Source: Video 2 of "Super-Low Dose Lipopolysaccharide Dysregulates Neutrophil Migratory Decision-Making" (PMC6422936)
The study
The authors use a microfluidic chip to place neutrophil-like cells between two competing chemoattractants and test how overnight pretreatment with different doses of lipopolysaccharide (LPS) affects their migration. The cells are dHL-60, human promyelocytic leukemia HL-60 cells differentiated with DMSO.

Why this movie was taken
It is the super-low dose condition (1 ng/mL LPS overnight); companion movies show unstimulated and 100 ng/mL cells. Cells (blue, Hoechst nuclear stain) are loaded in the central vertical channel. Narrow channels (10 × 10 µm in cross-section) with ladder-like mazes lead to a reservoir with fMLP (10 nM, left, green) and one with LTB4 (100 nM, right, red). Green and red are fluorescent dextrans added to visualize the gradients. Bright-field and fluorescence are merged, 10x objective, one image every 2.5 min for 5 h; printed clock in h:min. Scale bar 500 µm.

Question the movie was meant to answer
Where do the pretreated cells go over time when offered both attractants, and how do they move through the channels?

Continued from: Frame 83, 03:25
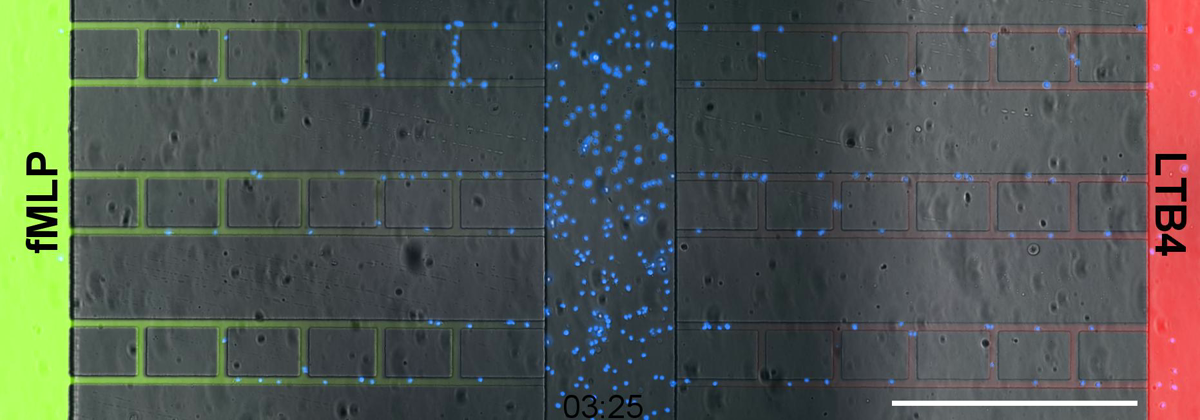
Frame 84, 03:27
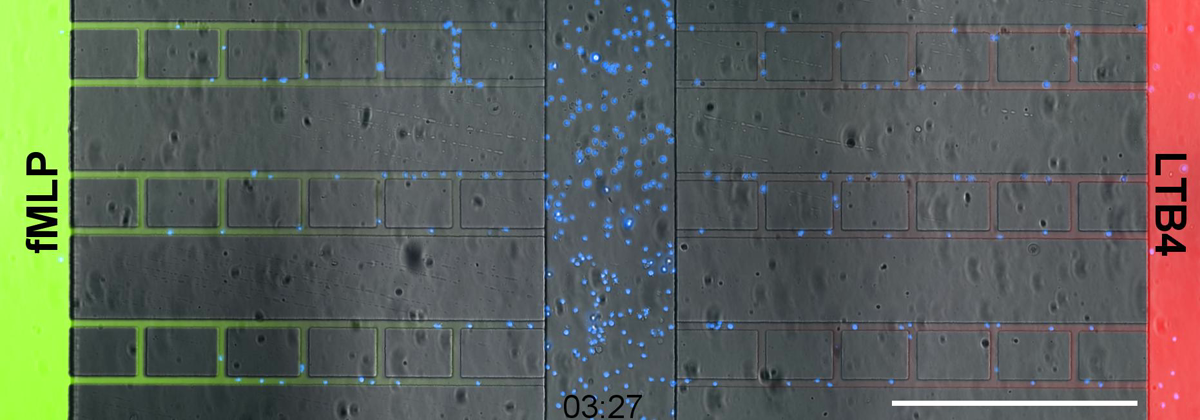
The cells near the fMLP source have mostly stopped rather than run, and the few clear steps go backward or sideways. In the middle ladder, the runner that had been retreating shifts only about 4 µm, so my reading of a lasting polarity switch now looks too strong. Its follower backs about 14 µm to a junction. On the upper rail a touching pair separates as the rear cell slips about 20 µm toward the centre while its partner holds, so losing contact does not restart the front cell.

In the bottom ladder, one cell crawls about 35 µm down a rung (roughly 14 µm/min), so it remains motile; nearby, three cells along the rail barely move. This mix suggests weak directional signalling, perhaps from desensitized FPR1 or a shallow gradient, rather than failed motility.

Cells still pack the innermost top-ladder rung. On the LTB4 side, some cells seem to enter rungs, and neither reservoir clearly gains arrivals.

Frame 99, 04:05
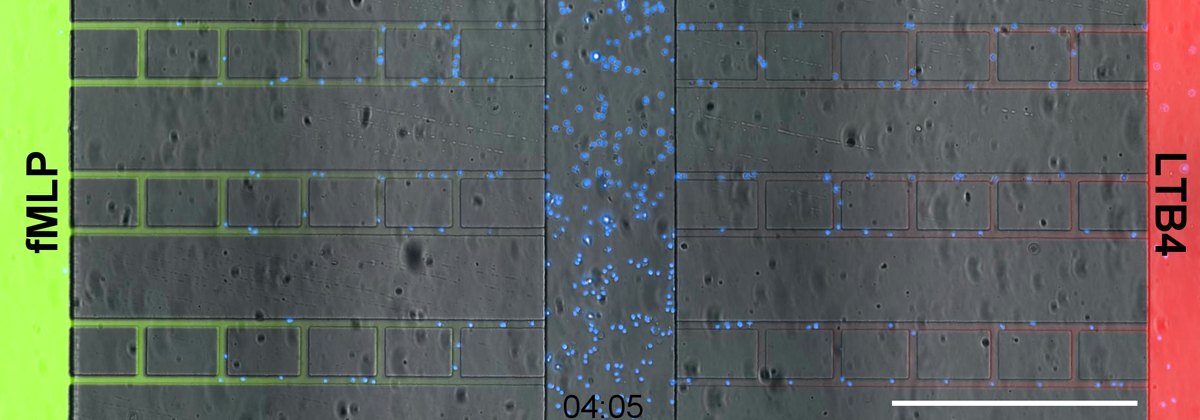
The cells near both sources now keep few of their gains, and most have slowed markedly. Toward LTB4, a lower-rail cell in the middle ladder creeps forward about 50 µm in over 30 minutes (near 1.5 µm/min, under a tenth of the early pace). The cell behind it backs up, then from about 03:45 gains about 110 µm (near 6 µm/min), passes a junction and stalls, so guidance is not wholly lost. A clump further back stays put; one cell leaves it, gains about 30 µm to a junction and then stalls. In the bottom ladder, the cell parked about 120 µm short does not move, while its neighbour advances and then appears to retreat.

Near fMLP, what seems to be the middle-ladder runner climbs the outermost rung, comes within about 105 µm of the reservoir at 03:42, then turns back; that ladder's front ends over 300 µm short. Repeated reversals in cells that can still crawl fit receptor desensitization or flattened gradients, while the creeping cells may also be tiring.

The packed top-ladder rung loosens as cells spread onto both rails, and new cells gather at the LTB4 entrances, so recruitment persists without clear reservoir gains.

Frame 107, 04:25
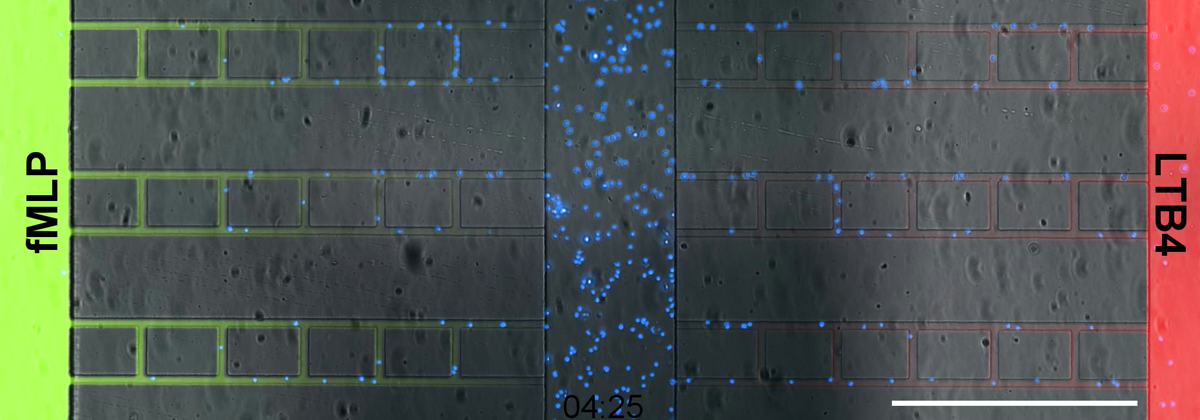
The cells near the centre on the fMLP side are now almost arrested. In the middle ladder, five of the six innermost upper-rail cells stay within a few micrometres for 20 minutes, and the other gains only about 20 µm. In the bottom ladder, three rail cells barely shift, while the one nearest the entrance drifts back about 30 µm (near 1.5 µm/min) to the mouth of the central channel, so a cell can leave the maze the way it came.

The motor machinery is not lost everywhere. One cell descends a bottom-ladder rung by about 45 µm in 7 minutes and touches another. One of the pair then steps onto the lower rail toward the centre, and the two sit together again by 04:25. The arrest is not specific to fMLP: the median speed is about 1 µm/min on both sides. In the companion movie without attractant it has also fallen, to about 2 µm/min, so declining motility probably accounts for most of the slowing, with weak guidance or desensitization adding to it.

The innermost top-ladder rung is densely packed again, so the loosening I noted was temporary. Toward LTB4, cells line a middle-ladder rung and several occupy the outer top rail, but neither reservoir clearly gains arrivals.

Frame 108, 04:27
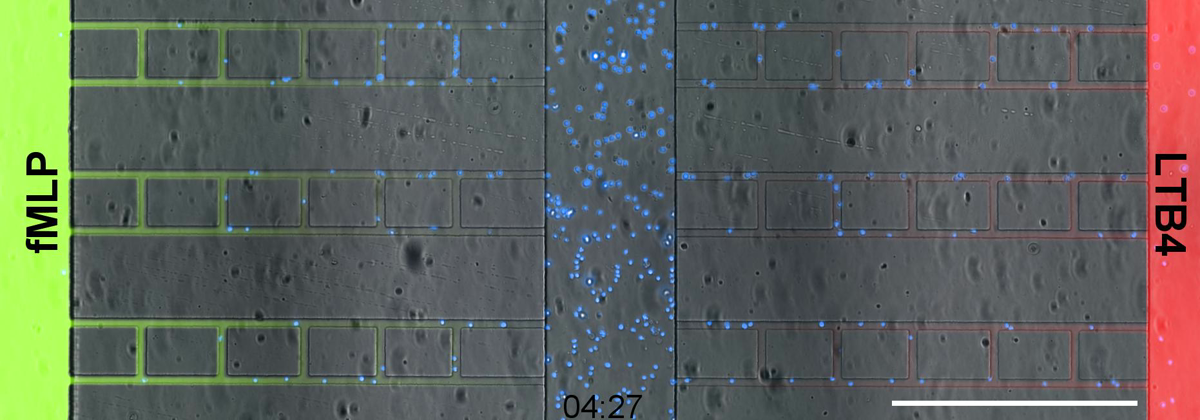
The fMLP-side cells near the centre remain almost arrested, but a few still take short steps, mostly slower than the early runs. In the middle ladder, seven of the eight visible upper-rail cells hold within a couple of micrometres, including those in contact. On its lower rail, two cells edge about 10–15 µm toward fMLP (roughly 4–6 µm/min). One nucleus is now stretched along the channel wall, which suggests that its cell is deforming as it crawls.

In the bottom ladder, the rung pair separates again: one cell climbs about 20 µm while its partner stays close to the rung's lower end. In the next rung, a cell descends about 12 µm, so neighbours move oppositely where there is little gradient to gain. This fits weak guidance combined with lowered motility; contact is evidently reversible rather than a lasting trap.

Toward LTB4, one top-ladder cell advances about 25 µm, but most hold. The innermost top fMLP rung stays packed, and neither reservoir clearly gains arrivals.

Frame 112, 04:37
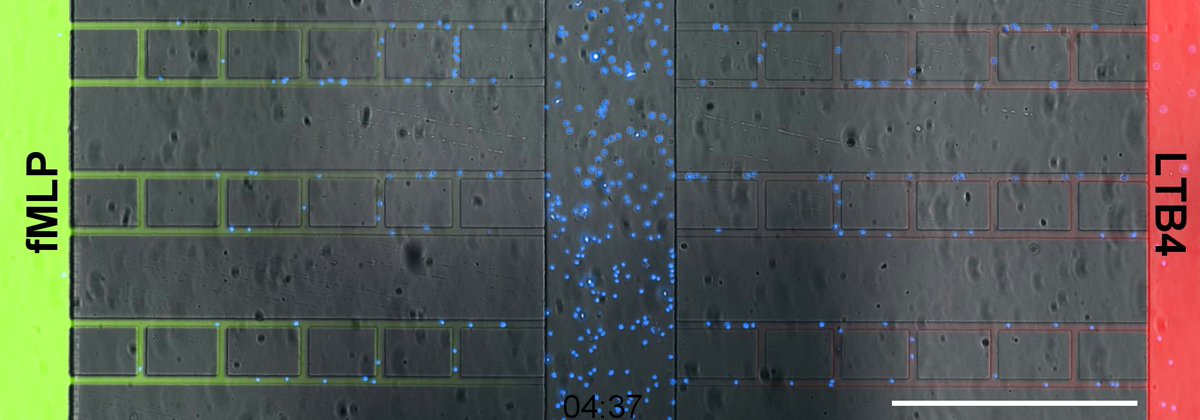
The cells near the centre on the fMLP side remain almost arrested on the rails; most clear movement is in the rungs, where steps gain little gradient. In the middle ladder, one cell leaves the upper rail and descends a rung by about 60 µm over 10 minutes (roughly 6 µm/min), slowing as it nears a stationary cell. The innermost upper-rail cells hold their places, and a lower-rail cell edges about 15 µm toward fMLP before stopping. In the bottom ladder, the upper cell of the rung pair climbs about 25 µm by 04:32, then slips back about 10 µm. Such slow, reversible steps still fit weak guidance plus reduced motility.

Directed movement is not gone. A top-ladder cell appears to advance about 90 µm toward LTB4 and join a group there, while the fMLP front cell in that ladder gains perhaps 40 µm. Central-channel cells also rearrange individually, so arrest is not universal. Neither reservoir clearly gains arrivals.

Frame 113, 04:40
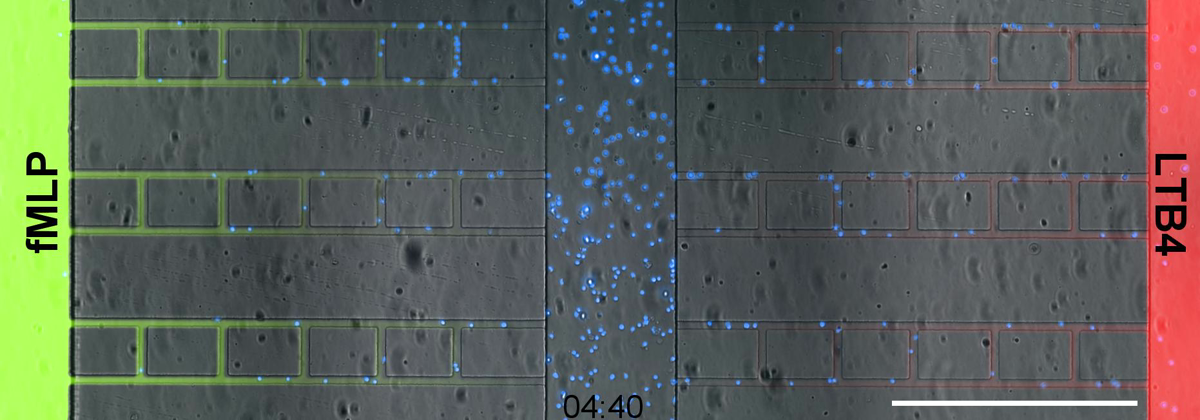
The fMLP-side cells near the centre stay mostly arrested, and the largest clear step there is again sideways. In the bottom ladder, the upper cell of the rung pair descends about 28 µm (roughly 11 µm/min) and rejoins its stationary partner, reversing its earlier climb. That is about half the early pace, so this cell keeps working crawling machinery but gains little gradient. In the next rung, a cell shifts to the opposite wall and its nucleus elongates, probably as the cell deforms, with hardly any travel along the rung. Three cells on the upper rail do not move.

In the middle ladder, the outermost cell of the upper file edges about 10 µm toward fMLP, while a lower-rail cell slips back by a similar distance; the others hold. Opposed steps alongside arrested neighbours still fit weak guidance with reduced motility, although the frames cannot separate receptor desensitization from flattened gradients. Neither reservoir clearly gains arrivals.

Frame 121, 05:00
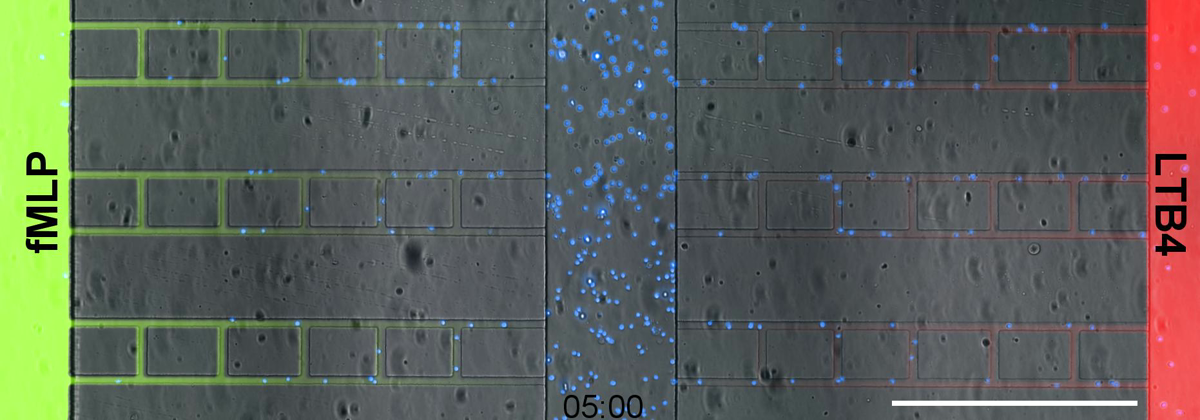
By five hours many cells nearest LTB4 are also arrested: in the outer middle ladder and the lower rail of the top ladder, most nuclei hold within a few micrometres for 20 minutes. The exceptions are slow or opposed. A group on the top ladder's upper rail creeps about 30–40 µm toward LTB4 while a cell just ahead slips back. On the middle ladder's lower rail, the creeping leader gains about 20 µm to the reservoir edge, while the cell behind slips back by a similar distance.

Some fMLP-side cells still travel, also in opposite directions. A bottom-ladder cell leaves its rung and comes within about 100 µm of the source, while the middle-ladder leader retreats about 110 µm into its followers. Several nuclei cross the fMLP reservoir, but they come in from beyond the field, not from a visible ladder.

The median speed on both sides is about 1 µm/min, and cells without attractant in the companion movie have slowed to the same pace. A general loss of motility, from fatigue or imaging stress, therefore explains the arrest better than receptor desensitization or flattened gradients. The LTB4 bias rests mainly on early completed journeys.

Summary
DHL-60 cells read attractants through receptors (FPR1 for fMLP, BLT1 for LTB4) and convert the difference along their length into a protrusive front and contractile rear. At 00:00 most sit in the central channel. By 00:37 leaders crawl both ways at nearly 20 µm/min, with about 37 cells toward LTB4 and fewer than 20 toward fMLP. First arrivals reach both sources by about 00:50–00:55. By 01:37 about fifteen nuclei are visible in the LTB4 reservoir, and about twenty by 01:57, while most fMLP-side cells remain partway, though individual leaders still finish (01:22, 01:57).

From 02:00 to 03:25 cells increasingly reverse, turn into rungs and stall on both sides, and one even leaves the LTB4 reservoir (02:52). Over the five hours the median speed falls from about 13 µm/min toward LTB4 and 8 µm/min toward fMLP to about 1 µm/min. Cells without attractant in a companion movie slow to the same pace, so a general decline in motility probably dominates, with weakened guidance adding to it. Many cells never visibly leave the centre.

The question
Answered for this movie: the pretreated cells go both ways, but more reach LTB4. Ladder occupancy is a poor readout. It is only moderately higher toward LTB4 from 01:57 onward (about 45–55 against 55–70), and 1 ng/mL LPS cells without attractant fill the ladders almost as well. Penetration separates the sides: from 01:05 onward the third of the maze nearest LTB4 holds about 13–22 cells and the third nearest fMLP no more than about 8, near the no-attractant level. Cells move as individuals or loose files, first in fast, persistent runs, later with reversals, rung detours and arrest.

The companion movies point to LPS dose. At 01:57 the fMLP reservoir holds about a dozen unstimulated cells against two in LTB4, and about forty 100 ng/mL cells against two or three. If the attractant doses match, LTB4's tenfold higher concentration cannot explain the switch. This is one movie per condition, loading differs, nuclei can be hidden by dextran and some enter reservoirs from outside the field, so counts are approximate.

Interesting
1. Cells turn back close to either source (03:22, 03:42), and one leaves LTB4 (02:52). Neutrophils between opposing IL-8 and LTB4 also oscillate, modelled as switching between locked targets (PMC3897492); a model of LPS training gets oscillation from the kinases that regulate FPR1 and BLT1 (PMC7940759). I am sure of the reversals, unsure of the cause. Test: image a polarity reporter with FPR1/BLT1 internalization, and count reversals with one attractant, both or none.

2. Cells repeatedly pack the innermost top-ladder rung on the fMLP side (01:37–05:00). They could recruit one another with their own LTB4, or the junction could trap them. Five cells also file briefly in one rung without attractant, so an applied gradient is not required. Relay is a guess. Test: block LTB4 synthesis (BLT1 blockade would also remove the applied cue), and alter the junction.

3. Neighbours differ sharply: at 01:57 one leader runs near 25 µm/min while another is stalled. This could reflect uneven differentiation, receptor levels or LPS response. I am confident of the difference, not its source. Test: sort cells by CD11b, FPR1 or BLT1, then compare persistence with and without LPS.

